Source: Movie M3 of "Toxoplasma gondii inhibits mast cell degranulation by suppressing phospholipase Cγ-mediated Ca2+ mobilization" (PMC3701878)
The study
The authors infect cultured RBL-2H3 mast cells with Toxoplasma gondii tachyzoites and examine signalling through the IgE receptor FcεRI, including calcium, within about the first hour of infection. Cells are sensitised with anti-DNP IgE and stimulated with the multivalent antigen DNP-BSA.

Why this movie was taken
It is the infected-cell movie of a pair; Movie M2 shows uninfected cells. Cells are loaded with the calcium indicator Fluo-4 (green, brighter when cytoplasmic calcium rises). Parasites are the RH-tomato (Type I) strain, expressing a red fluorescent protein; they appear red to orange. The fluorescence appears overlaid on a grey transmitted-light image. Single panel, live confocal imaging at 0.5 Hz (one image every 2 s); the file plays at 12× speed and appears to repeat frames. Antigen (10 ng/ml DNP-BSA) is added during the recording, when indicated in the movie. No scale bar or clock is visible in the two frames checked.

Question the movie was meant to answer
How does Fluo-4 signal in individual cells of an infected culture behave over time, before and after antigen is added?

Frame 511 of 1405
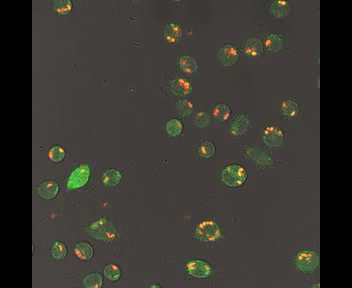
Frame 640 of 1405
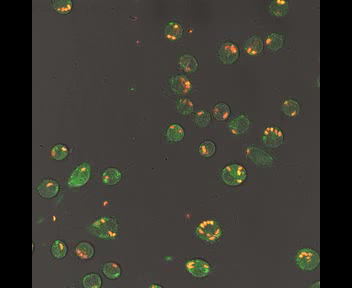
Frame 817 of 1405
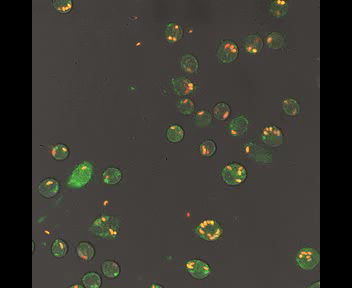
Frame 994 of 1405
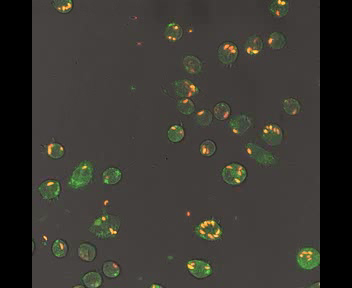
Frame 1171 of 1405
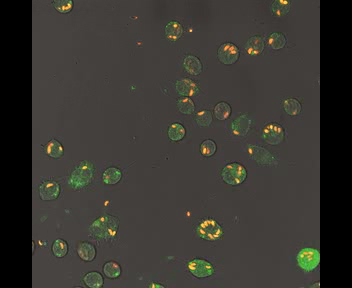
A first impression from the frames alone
Host spreading predicts calcium bursting better than parasite load. Most hosts that look spread or polarised at the start release calcium after antigen: the teardrop, spindle, bipolar and broad triangular hosts and the ruffling host above the spindle cell. The ring host and the triangular host in the upper column are the spread exceptions. Of more than twenty rounded hosts only about three burst (one beside each flank of the teardrop cell, and the right-edge host); the cut-off lower-edge host cannot be classed. Loads overlap: single-parasite and roughly five-parasite hosts fire, while the ten-parasite ring host stays level. Integrin adhesion and a spread cortex are known to support FcεRI signalling, so infection could lower the response indirectly by rounding or loosening hosts. Weak dye loading in grey round cells could also hide bursts. If this holds, part of the difference from the more spread uninfected culture of M2 may be a shape or attachment effect.

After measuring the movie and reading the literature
Spread infected mast cells fire more than round
In one film of Toxoplasma-infected mast cells, 5 of 7 spread cells but only 3 of 21 rounded cells gave calcium bursts after antigen, yet 6 of 8 compact uninfected cells in the companion film also burst, so round shape alone does not explain the silence.

The question is whether a mast cell's shape, rather than its parasite load, decides if it still answers antigen after Toxoplasma infection. Two needed tests fall short. Shape does not outperform load, and the test that shape matters more in infected than uninfected cells is not significant (p=0.08-0.25). A third, ionomycin to prove that silent cells can respond, cannot be run on these films.

The pattern itself is seen. Among 28 infected hosts, 5 of 7 spread or polarised cells burst, against 3 of 21 rounded ones (p=0.0095), and they are the cells the first reader named. Bursts fill the whole cell and are visible by eye. Measured outlines agree in direction (area AUC 0.80, aspect ratio 0.80), but the split into compact and other cells is then weaker (p=0.03-0.20). Focus jumps after antigen; this would hide bursts in flat cells rather than invent them.

Low red area over time predicts bursting as well as shape does (AUC 0.80 and 0.76), and so does position in the field (0.77). Parasite counts from one plane miss many, because hosts that looked empty reveal parasites after the focus jump. Eight bursting cells cannot separate these.

Shape as the explanation meets its refuting test. In uninfected M2, compact cells burst as often as others, 6/8 against 25/34 (a check by eye). Matched for shape, infected cells respond less: 3/21 against 6/8 by eye, 2/14 against 10/15 by outline (p=0.004 and 0.008). Against this, the strictly circular uninfected cells are only 3/5 (p=0.06), one outline cut-off gives p=0.06, and larger M2 cells tend to burst more (p=0.055), so a small contribution of spreading stays open.

The paper points the same way. Its bulk assay on suspended cells still lost 39% of the calcium response, and under cytochalasin D, where the pictured cells are round, control release rises yet parasites still lower it. Fig. 3C shows this field without analysis by shape; Fig. A1 shows that selected infected cells can stay spread.

The best reading, an inference, is that infection suppresses signalling directly and roundness marks affected or poor cells. Cause and mechanism are untested. Rounding after invasion is known in dendritic cells, and adhesion-enhanced secretion in RBL cells. A block confined to rounded hosts would be new, but I give it 12%: one field per condition, seven spread hosts. Several fields scored blind, with z-stacks and ionomycin, would settle it.

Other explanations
1. Shape/attachment causes part of the M2-M3 difference (the reader's reading). For: the M3 association; the much rounder M3 field; area trend in M2; fibronectin adhesion is reported to enhance RBL secretion. Against: shape-matched infected cells still respond less; suspended-cell and cytochalasin results. About 12% as a main cause; a smaller share is not excluded.
2. Poor dye loading or viability of round cells. For: baseline brightness AUC 0.72, p=0.07. Against: bright round hosts stay silent (Q 69, V 46), a dim infected host bursts (left flank 32), and dim round uninfected r5 (about 20) bursts. The decisive ionomycin test cannot be run on these films. About 10%.
3. Parasite load or field position is the real predictor: AUC 0.80 and 0.77, not separable from shape here. About 10%.
4. Focus artefact: the jump at frame 163 dims flat cells, which would hide their bursts (opposite bias) and cannot make whole-cell bursts after 700. About 3%.
Censoring: two hosts first burst at 1234 and 1345 of 1405, so silent does not mean unable.

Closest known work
Nearest opened: PMC3912355 (passages): states, citing Hamawy 1992 (not opened), that RBL-2H3 adherence to fibronectin enhances degranulation, with spreading; same cell line and idea, no infection, no single-cell calcium. PMC3701878 (opened): the same movie; infected vs uninfected, not by shape. PMC4583262 (passages): Toxoplasma-infected dendritic cells round up and lose podosomes soon after invasion, bystanders do not; no FcεRI or calcium. PMC4133723 (abstract and passages): Cdc42 needed for antigen-stimulated calcium oscillations in RBL cells; no infection or shape comparison. PMC12691643, PMC8254729: abstracts seen in search only. Left as new: only the count of bursting by shape within one infected field and its shape-matched comparison with M2.

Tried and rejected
First automatic outlines were spoiled by codec halos and not used; a tighter version worked for most cells, but failed for host I and spilled over for Y. Burst threshold 0.2 added peaks in six more M3 hosts (B, C, E, H, Z among them); not inspected one by one, but the shape split held (p=0.0014). Onset in M2 did not differ by shape (p=0.64). Bursts per spread responder did not differ between films (median 5 vs 6, p=0.56). Searches found no paper relating host shape to calcium response in Toxoplasma-infected mast cells.

